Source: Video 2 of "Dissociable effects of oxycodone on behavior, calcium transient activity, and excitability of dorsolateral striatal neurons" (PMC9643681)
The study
The authors image calcium activity in medium-sized spiny neurons of the dorsolateral striatum, and in cortical pyramidal neurons for comparison, in freely moving mice carrying a head-mounted miniature microscope (UCLA Miniscope V3). They test the acute effect of a systemic injection of oxycodone, a mu-opioid receptor agonist, or saline.

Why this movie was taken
It is the post-drug recording, 15 min after oxycodone (3 mg/kg, intraperitoneal), in a D1-Cre mouse; Supplementary Video 1 is the pre-drug counterpart. A virus delivered Cre-dependent GCaMP6f to the dorsal striatum, so the calcium sensor is predominantly in direct-pathway neurons (brighter when calcium rises); surrounding neuropil can also fluoresce. Single greyscale view through a 1.8 mm GRIN lens. The video is raw: no motion correction or background subtraction. Acquisition was at 20 frames per second in sessions of about 5 min; the clip's playback speed is not stated, and about half of the file's frames are duplicates. No clock or scale bar.

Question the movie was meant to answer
What calcium activity do direct-pathway striatal neurons show 15 min after oxycodone, in how many cells and how often, and does it differ from before the drug?

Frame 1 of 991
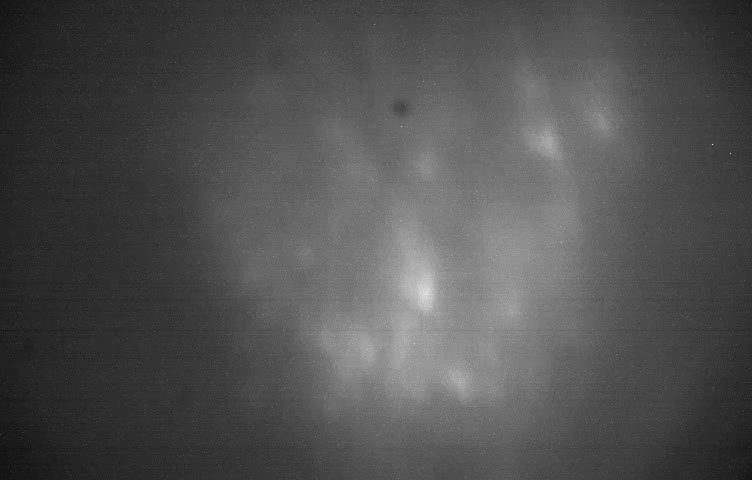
Direct-pathway spiny neurons, the GABAergic cells that project to the basal ganglia output nuclei and help promote movement, carry the GCaMP6f seen here. From other work, these neurons rest strongly hyperpolarised by inward-rectifier potassium channels and fire only when many cortical and thalamic glutamate inputs converge. Spiking then admits calcium through voltage-gated channels, and dopamine acting on D1 receptors makes that response more likely.

Oxycodone could push this circuit either way. Mu receptors couple to Gi/o, so they can quiet the spiny neurons that express them and reduce glutamate release from their inputs. By inhibiting GABA neurons that restrain midbrain dopamine cells, they can also raise striatal dopamine and favour D1-cell firing. The recording tests the net effect 15 min after injection.

At this moment a handful of separate, probable somata stand out: the brightest is near the centre of the labelled tissue, with a fainter pair to one side and weaker ones along the opposite margin. A diffuse glow surrounds them, probably neuropil and out-of-focus cells. One frame cannot tell a calcium transient from strong sensor expression or high resting calcium, so firing, and any change from before the drug, remain open; silent neurons may be hidden in the glow.

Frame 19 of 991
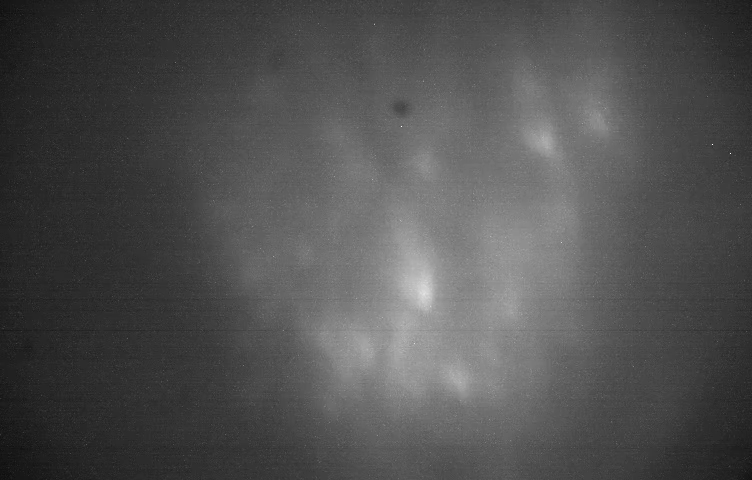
The direct-pathway neurons show no clear calcium transient in this interval. The central soma stays brightest, and the pair to one side and the cells along the opposite margin hold nearly the same relative brightness. The whole tissue shifts slightly past a fixed dark speck, and one cell of the pair brightens by only 1 to 2% as it moves. Without a rise and decay of its own, brain movement or a small focus change explains that better than calcium entry.

GCaMP6f usually loses much of its signal within a few hundred milliseconds after a brief burst. If this stretch lasts about that long, which the unstated playback speed leaves uncertain, the steady glow is probably resting fluorescence from strong sensor expression or raised baseline calcium. Sustained firing could also hold it up.

Quiet is the usual state of a spiny neuron between converging excitatory inputs, so a short lull like this does not show that oxycodone has suppressed them.

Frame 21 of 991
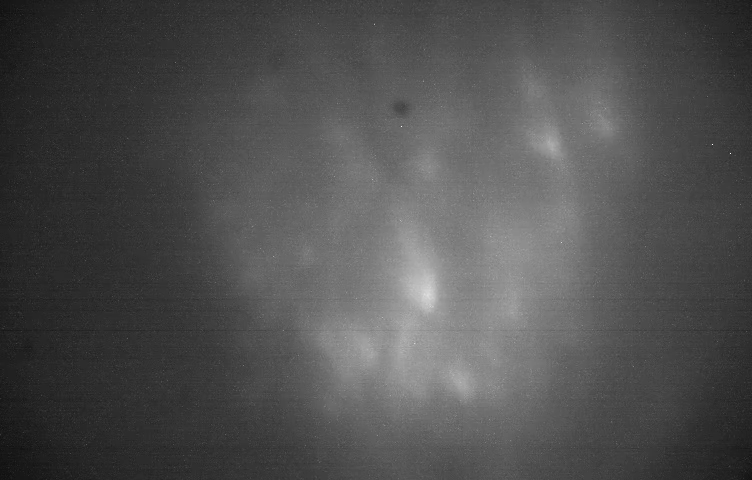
The direct-pathway neurons again show no calcium transient that can be separated from movement. All the visible somata, from the central cell to the pair at one side and the cell near the opposite margin, slide the same way while the dark speck stays fixed. The brain is therefore moving under the lens, probably jolted by the mouse's own head or body movement. The pair dims slightly as it moves, which fits cells slipping out of focus; calcium extrusion would dim a cell without displacing it.

With duplicate frames, this interval may hold only one or two new images. That is long enough for a GCaMP6f rise to begin, but no soma brightens on its own. If the mouse is indeed moving, the lack of response here is only weak evidence about the drug: in other work, direct-pathway neurons fire sparsely, with different subsets active in different movements, so these few cells could stay silent with or without oxycodone.

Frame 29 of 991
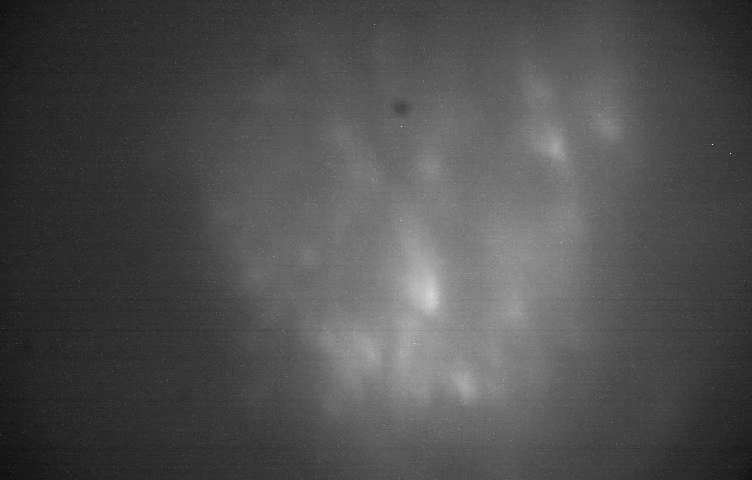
The direct-pathway neurons still show no separable calcium transient, and the tissue keeps moving. The central soma, the pair to one side and the cell near the opposite margin creep a little further in the same direction relative to the fixed dark speck. Their spacing is nearly unchanged, so the tissue is moving as a block, probably still displaced by the animal's movement or slowly resettling. Several somata and the surrounding glow soften slightly together, which fits a small focus change better than many neurons losing calcium at once.

The neuropil also shows no local flare. Widespread synchronous input strong enough to drive dendritic calcium might brighten it, though this blurred signal would miss weak or scattered input.

The central cell has now outshone its neighbours in every frame described. That favours strong sensor expression or high resting calcium over a brief burst, but repeated firing remains possible. Neither suppression nor activation by oxycodone can be inferred yet.

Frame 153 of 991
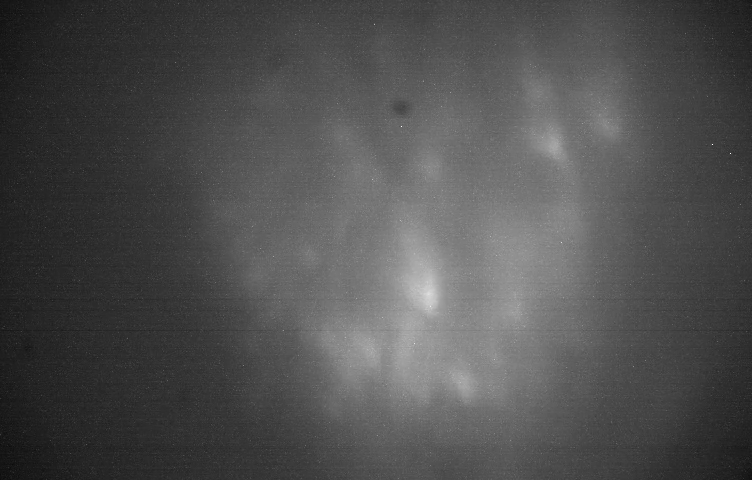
The direct-pathway neurons stay quiet through this longer stretch, with no soma showing a clear rise and decay of GCaMP6f fluorescence. The central cell, the pair to one side and the cells near the opposite margin keep almost the same relative brightness, and the surrounding neuropil shows no local flare. The small remaining shifts are shared between cells, so the tissue has largely settled after its earlier movement.

The central cell's persistence now argues more strongly against the tail of one brief burst. About 60 distinct images would span roughly 3 s if none were skipped at acquisition, well beyond the usual GCaMP6f decay. Resting fluorescence is the likelier source, although steady firing could also hold calcium up, and a short, weak transient could have been missed.

Most visible neurons therefore probably remain below spike threshold. Oxycodone is not driving obvious synchronous firing here, but without the pre-drug rate this lull cannot be called suppression.

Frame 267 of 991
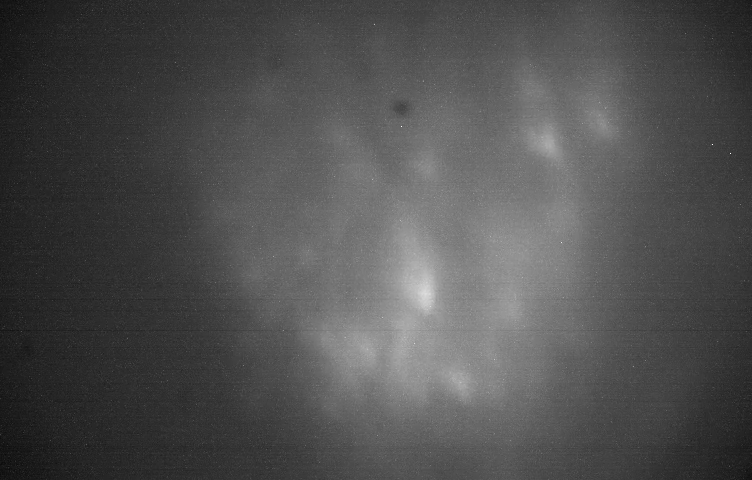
The direct-pathway neurons remain without a clear calcium transient. The central soma, the pair to one side and the cells near the opposite margin hold almost steady GCaMP6f fluorescence, and only at the end do they shift together past the fixed dark speck. As they shift they sharpen slightly and most brighten by about 1 to 3%. That could be mistaken for a population calcium rise, but the glow around them brightens too and follows the displacement step by step, so it is probably brain movement bringing the tissue into better focus as the mouse moves its head or body.

If this movement does mark a new action, none of these neurons visibly joins it, though a response could lag behind the jolt or be too weak to rise above the neuropil glow.

The quiet so far would span roughly 7 s if duplicates are the only distortion of time. Spiny neurons in other calcium-imaging work often fire sparsely and respond unreliably even to repeated movements (PMC11057506), so a handful of cells could stay silent this long by chance. The lull is compatible with opioid suppression but does not demonstrate it.

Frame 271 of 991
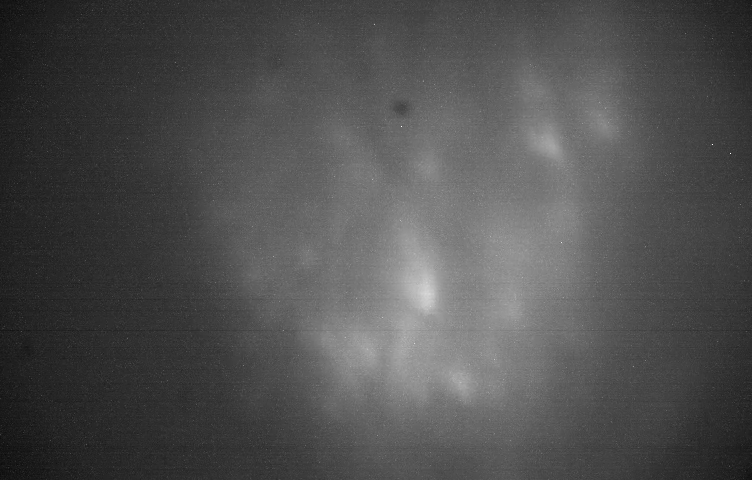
The direct-pathway neurons show no calcium transient just after the jolt. The tissue stops moving away and begins to slide back past the fixed dark speck, and the central soma, the pair at one side and the surrounding glow lose about 0.2 to 1.5% of their brightness as it does. Cells and glow fade with the change in position, so a shared change of focus explains the dimming without calcium falling in any one cell.

The interval probably holds only about two new images, or 0.1 s at the acquisition rate. GCaMP6f could begin to rise in that time after a strong burst, yet no soma or patch of neuropil brightens. A delayed or weak response to the movement therefore remains possible, and the interval adds almost nothing about oxycodone's effect on firing.

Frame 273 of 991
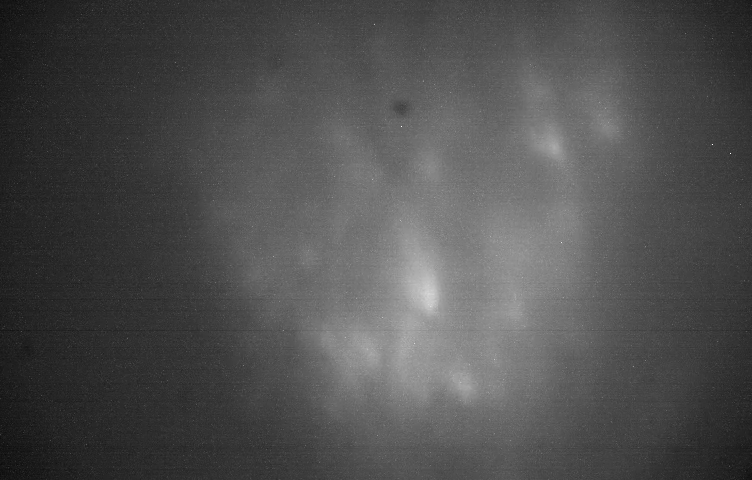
The direct-pathway neurons still show no calcium transient. The central soma, the pair to one side and the cell near the opposite margin slide back together by a fraction of a soma width past the fixed dark speck, nearly to where they lay before the jolt, with little change in their spacing. Their fluorescence drops back by up to about 2% in the same step. GCaMP6f normally takes longer than this to release calcium and dim, so the brief brightening around the jolt is better explained by movement than by a burst shared across the cells.

The interval probably adds only one new image, about 0.05 s at the acquisition rate. GCaMP6f takes roughly that long or longer to reach its peak after spiking, so firing triggered by the movement could have begun without yet brightening a soma. This tells us only that no cell was already responding strongly, and nothing new about oxycodone.

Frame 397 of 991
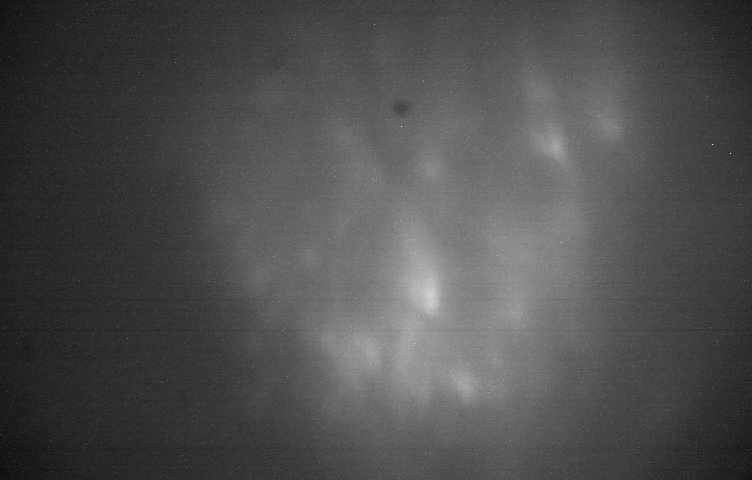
The direct-pathway neurons did not respond visibly after the jolt. The central soma, the pair to one side and the cells near the opposite margin keep nearly the same GCaMP6f brightness, with no rise and decay in any one of them and no flare in the neuropil. Their small residual shifts are shared, so the tissue has largely resettled.

About 62 distinct images, or roughly 3 s if none were skipped, give a strong movement-related burst time to brighten a soma. A delayed strong or prolonged response, left open earlier, is now less likely, though a weak or very brief one could have been missed. These cells probably received too little convergent excitation to spike strongly. Opioid inhibition of them or their glutamate inputs could contribute, but so could ordinary sparse firing, and roughly 10 s of quiet cannot separate the two.

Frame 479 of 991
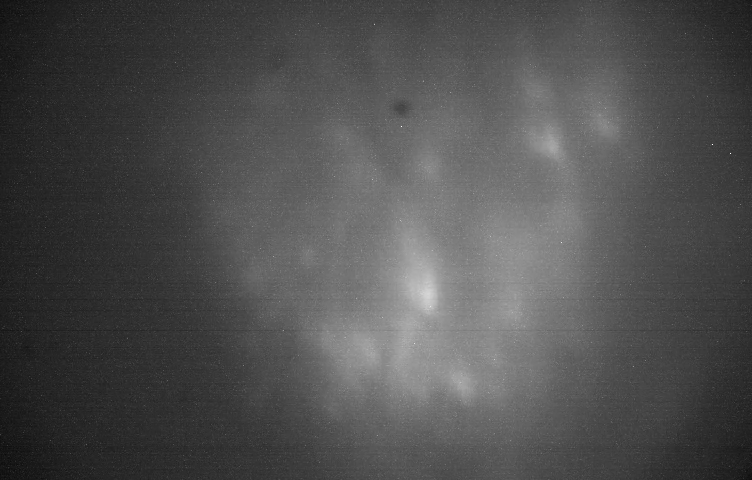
The direct-pathway neurons stay quiet for about another 2 s (roughly 41 distinct images, if none were skipped). The central soma, the pair to one side and the cells near the opposite margin keep nearly steady GCaMP6f fluorescence, and no soma or patch of neuropil rises and decays alone. Toward the end the cells slip together past the fixed dark speck and brighten by about 1 to 3%, as they would if the moving brain came slightly into better focus; no single cell shows a separate calcium rise.

This renewed displacement hints that the mouse is not fully immobile. If so, simple stillness, which would lower direct-pathway firing by itself, is a less complete explanation for the silence, although small head movements or grooming may recruit few of these cells. About 12 s have now passed without a clear event. That makes frequent, strong firing in the visible cells less likely, but opioid inhibition and naturally sparse firing still predict the same picture.

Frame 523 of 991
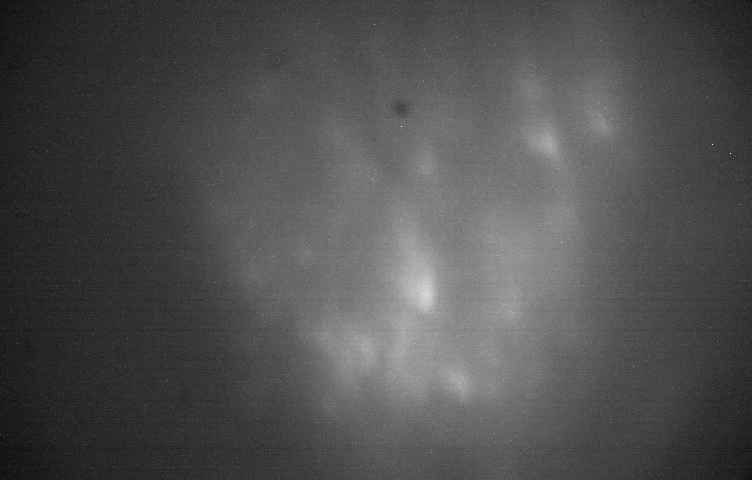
The direct-pathway neurons add another second or so of quiet (about 22 distinct images, if none were skipped), and no soma shows a GCaMP6f rise and decay. The central cell, the pair to one side and the cells near the opposite margin keep their relative brightness and spacing. They drift steadily together past the fixed dark speck, by about a tenth of a soma width, and brighten together by up to about 2%. Because the surrounding glow brightens with them, the continuing brain movement accounts for the change without calcium entry.

This interval also follows the latest displacement for long enough that a strong, prompt burst should have brightened a visible soma. None did, as after the earlier jolt, so these cells are probably not strongly recruited by whatever movement shifts the brain. They may belong to ensembles for other actions, or opioid inhibition may be weakening their excitation. About 13 s of silence in so few cells cannot decide between these.

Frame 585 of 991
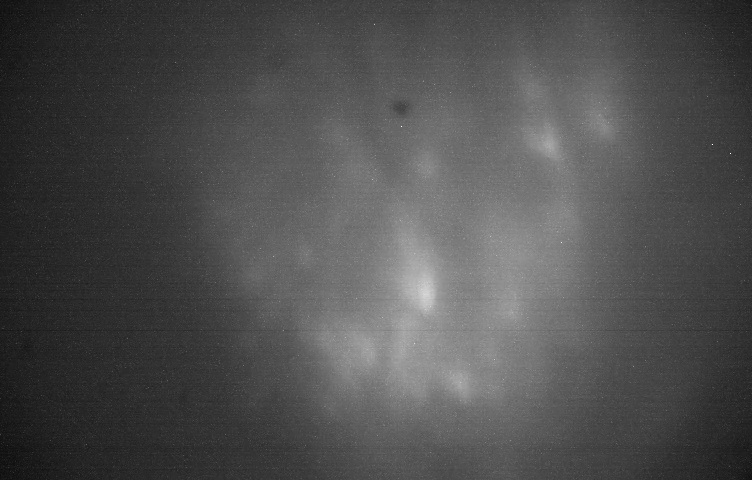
The direct-pathway neurons remain quiet for roughly another 1.5 s (about 31 distinct images, if none were skipped). The central soma, the pair to one side and the cells near the opposite margin keep their relative GCaMP6f brightness. The small shifts and faint softening are shared across the tissue, so they need no change in calcium.

The silence now totals about 15 s. It does not rule out a rise in striatal dopamine after oxycodone: in other work, D1 signalling mainly makes spiny neurons more responsive to glutamate and does little to fire them from their hyperpolarised rest. Dopamine could therefore be high while these cells stay silent for lack of convergent excitation, which mu receptors on glutamate terminals may also be weakening. Both ideas remain guesses, because calcium in a few cells reports neither dopamine nor transmitter release, and naturally sparse firing still fits.

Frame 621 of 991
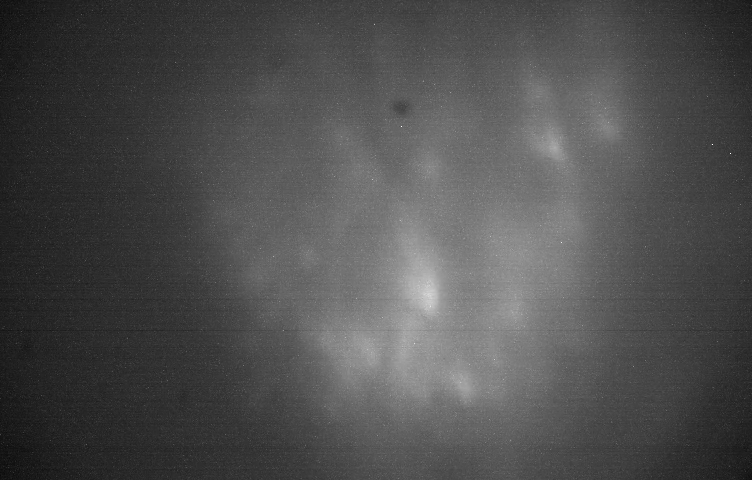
The direct-pathway neurons stay quiet for roughly another second (about 18 distinct images, if none were skipped). No soma or patch of neuropil shows a separate GCaMP6f rise and decay. Through the interval the central cell, the pair to one side and the cells near the opposite margin slide back past the fixed dark speck, to about where they lay before the latest displacement, and lose up to about 2% of their brightness together. The brain is resettling, so the dimming does not require calcium to fall.

Steady fluorescence also says little about how far these neurons sit below threshold. GCaMP6f mainly follows spike-driven calcium entry, so if mu receptors were hyperpolarising the cells or trimming their glutamate input, a neuron already silent would look the same. Opioid inhibition would show mainly as fewer transients than before the drug, and with none seen in nearly 16 s, that comparison still needs the pre-drug recording.

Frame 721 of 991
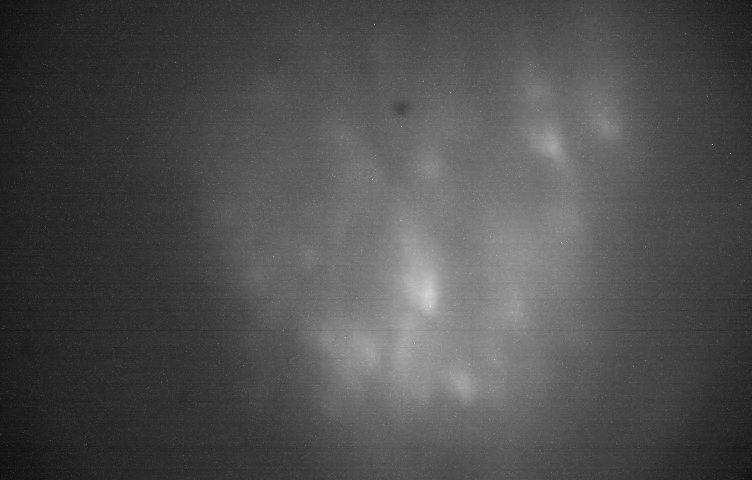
The direct-pathway neurons stay quiet for roughly another 2.5 s (about 50 distinct images, if none were skipped), bringing the silence to about 18 s. The central soma, the pair to one side and the cells near the opposite margin hold their GCaMP6f brightness, apart from a rise of up to about 2%, clearest in the pair, as the tissue shifts together at the end. No soma or patch of neuropil rises and decays alone, though a weak, very brief transient could have been missed.

The central cell's evenness now weakens the sustained-firing explanation further. Spiny neurons in other work fire in irregular bursts, which should make its fluorescence fluctuate, so its glow is probably resting signal.

That leaves another possible cause of silence besides opioid inhibition and sparse firing: the brightest cells may overexpress the sensor, which in other preparations can disturb calcium channels and calcium dynamics (PMC5904127) and might blunt their transients. Seeing these same cells fire before the drug would argue against it.

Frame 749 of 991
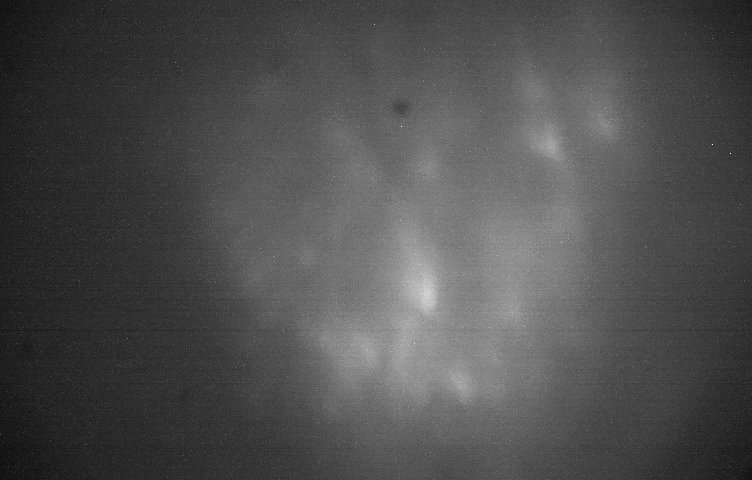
The direct-pathway neurons stay quiet for roughly another 0.7 s (about 14 distinct images, if none were skipped), taking the silence to nearly 19 s. The central soma, the pair to one side and the cells near the opposite margin slip together past the fixed dark speck early in the interval, stay displaced for about a quarter of a second, snap back and begin to slip again at the end. Their GCaMP6f brightness rises by up to about 2% and falls with each position. The fall is as abrupt as the return, unlike the slower decay of the sensor, so these are brain movements and not a shared calcium transient.

Opioids, including oxycodone, can make mice run more in other work (PMC9416758), partly through raised striatal dopamine, and running normally recruits some direct-pathway neurons. If these repeated shifts came from such running, silence in all the visible cells would be more notable. They could equally come from small head movements, and without a view of the animal the silence cannot be matched to its behaviour or credited to the drug.

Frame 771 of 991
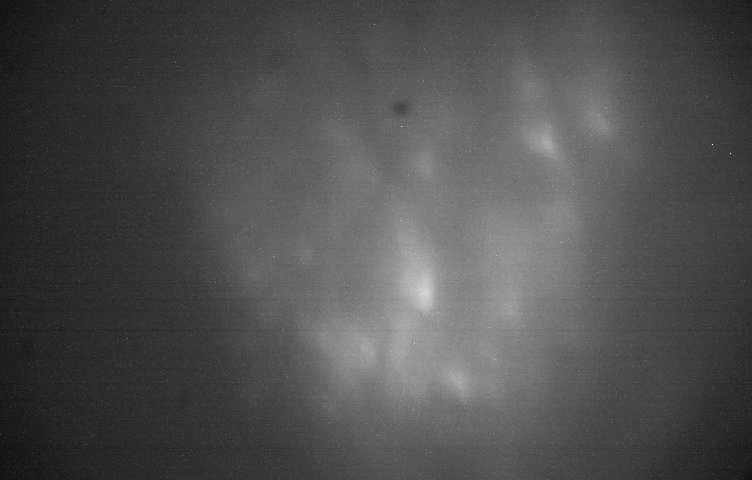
The direct-pathway neurons stay quiet for roughly another half second (about 11 distinct images, if none were skipped). The central soma, the pair to one side and the cells near the opposite margin keep their relative GCaMP6f brightness while slipping slightly together past the fixed dark speck, so the brain moved again without a separable calcium rise.

The accumulated silence now puts a rough limit on firing. About six visible somata over some 19 s give nearly two cell-minutes without a clear event. If each produced a few independent events per minute, several should have appeared, so the chance lull allowed in earlier notes is becoming less convincing at that rate. A lower natural rate, shared pauses across an ensemble, poorly responsive overexpressing cells or opioid inhibition remain possible. Only these cells' pre-drug rate could show whether oxycodone lowered their activity.

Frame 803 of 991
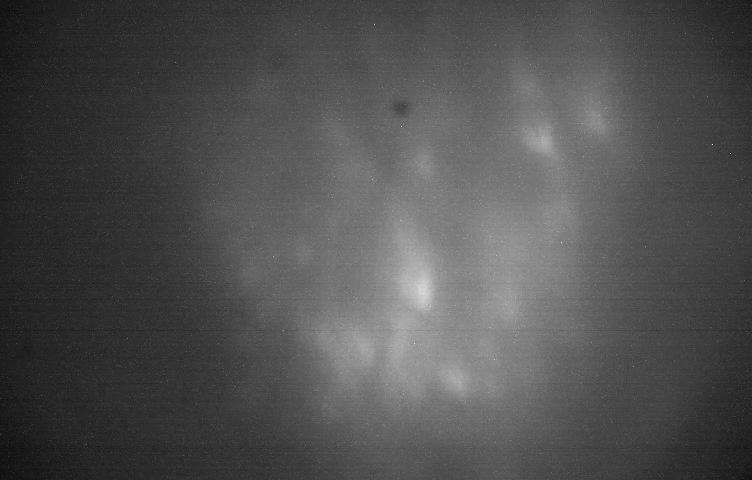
The direct-pathway neurons stay quiet for roughly another 0.8 s (about 16 distinct images, if none were skipped), taking the silence to about 20 s. The central soma, the pair to one side and the cells near the opposite margin move slightly together past the fixed dark speck, and none shows a separate GCaMP6f rise and decay.

No new soma emerges from the dimmer tissue either. GCaMP6f is dim at low calcium, so a healthy silent spiny neuron may be nearly invisible until it fires. The two cell-minutes estimated earlier therefore covered only cells bright at rest, which may be a poor sample if they overexpress the sensor. The lack of newly appearing cells suggests that strong firing is rare in the wider in-focus population too, although few cells may be in focus or expressing. Opioid inhibition could produce this broader quiet, but so could a naturally inactive ensemble.

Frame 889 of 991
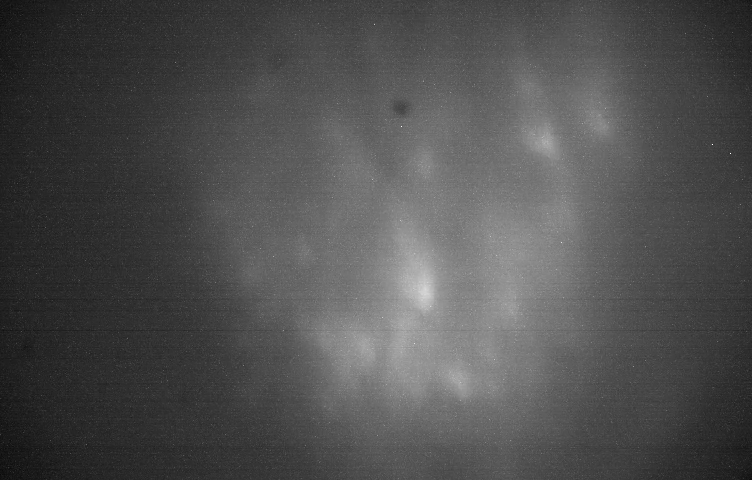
The direct-pathway neurons stay quiet for roughly another 2 s (about 43 distinct images, if none were skipped), bringing the silence to about 22 s. The central soma, the pair to one side and the cells near the opposite margin hold their relative GCaMP6f brightness, and no dim neighbour emerges. A slight shared slip and softening at the end again fits brain movement, though a weak, brief transient could have been missed.

If oxycodone contributes to this quiet, it need not act on these neurons directly. In other work, mu receptors are concentrated in the striosome compartment, while most direct-pathway neurons lie in the surrounding matrix, where opioids can still reduce glutamate release from their inputs. The visible cells are therefore probably more exposed to weakened excitation than to direct inhibition. Their compartment is not marked here, and a naturally inactive ensemble would look the same.

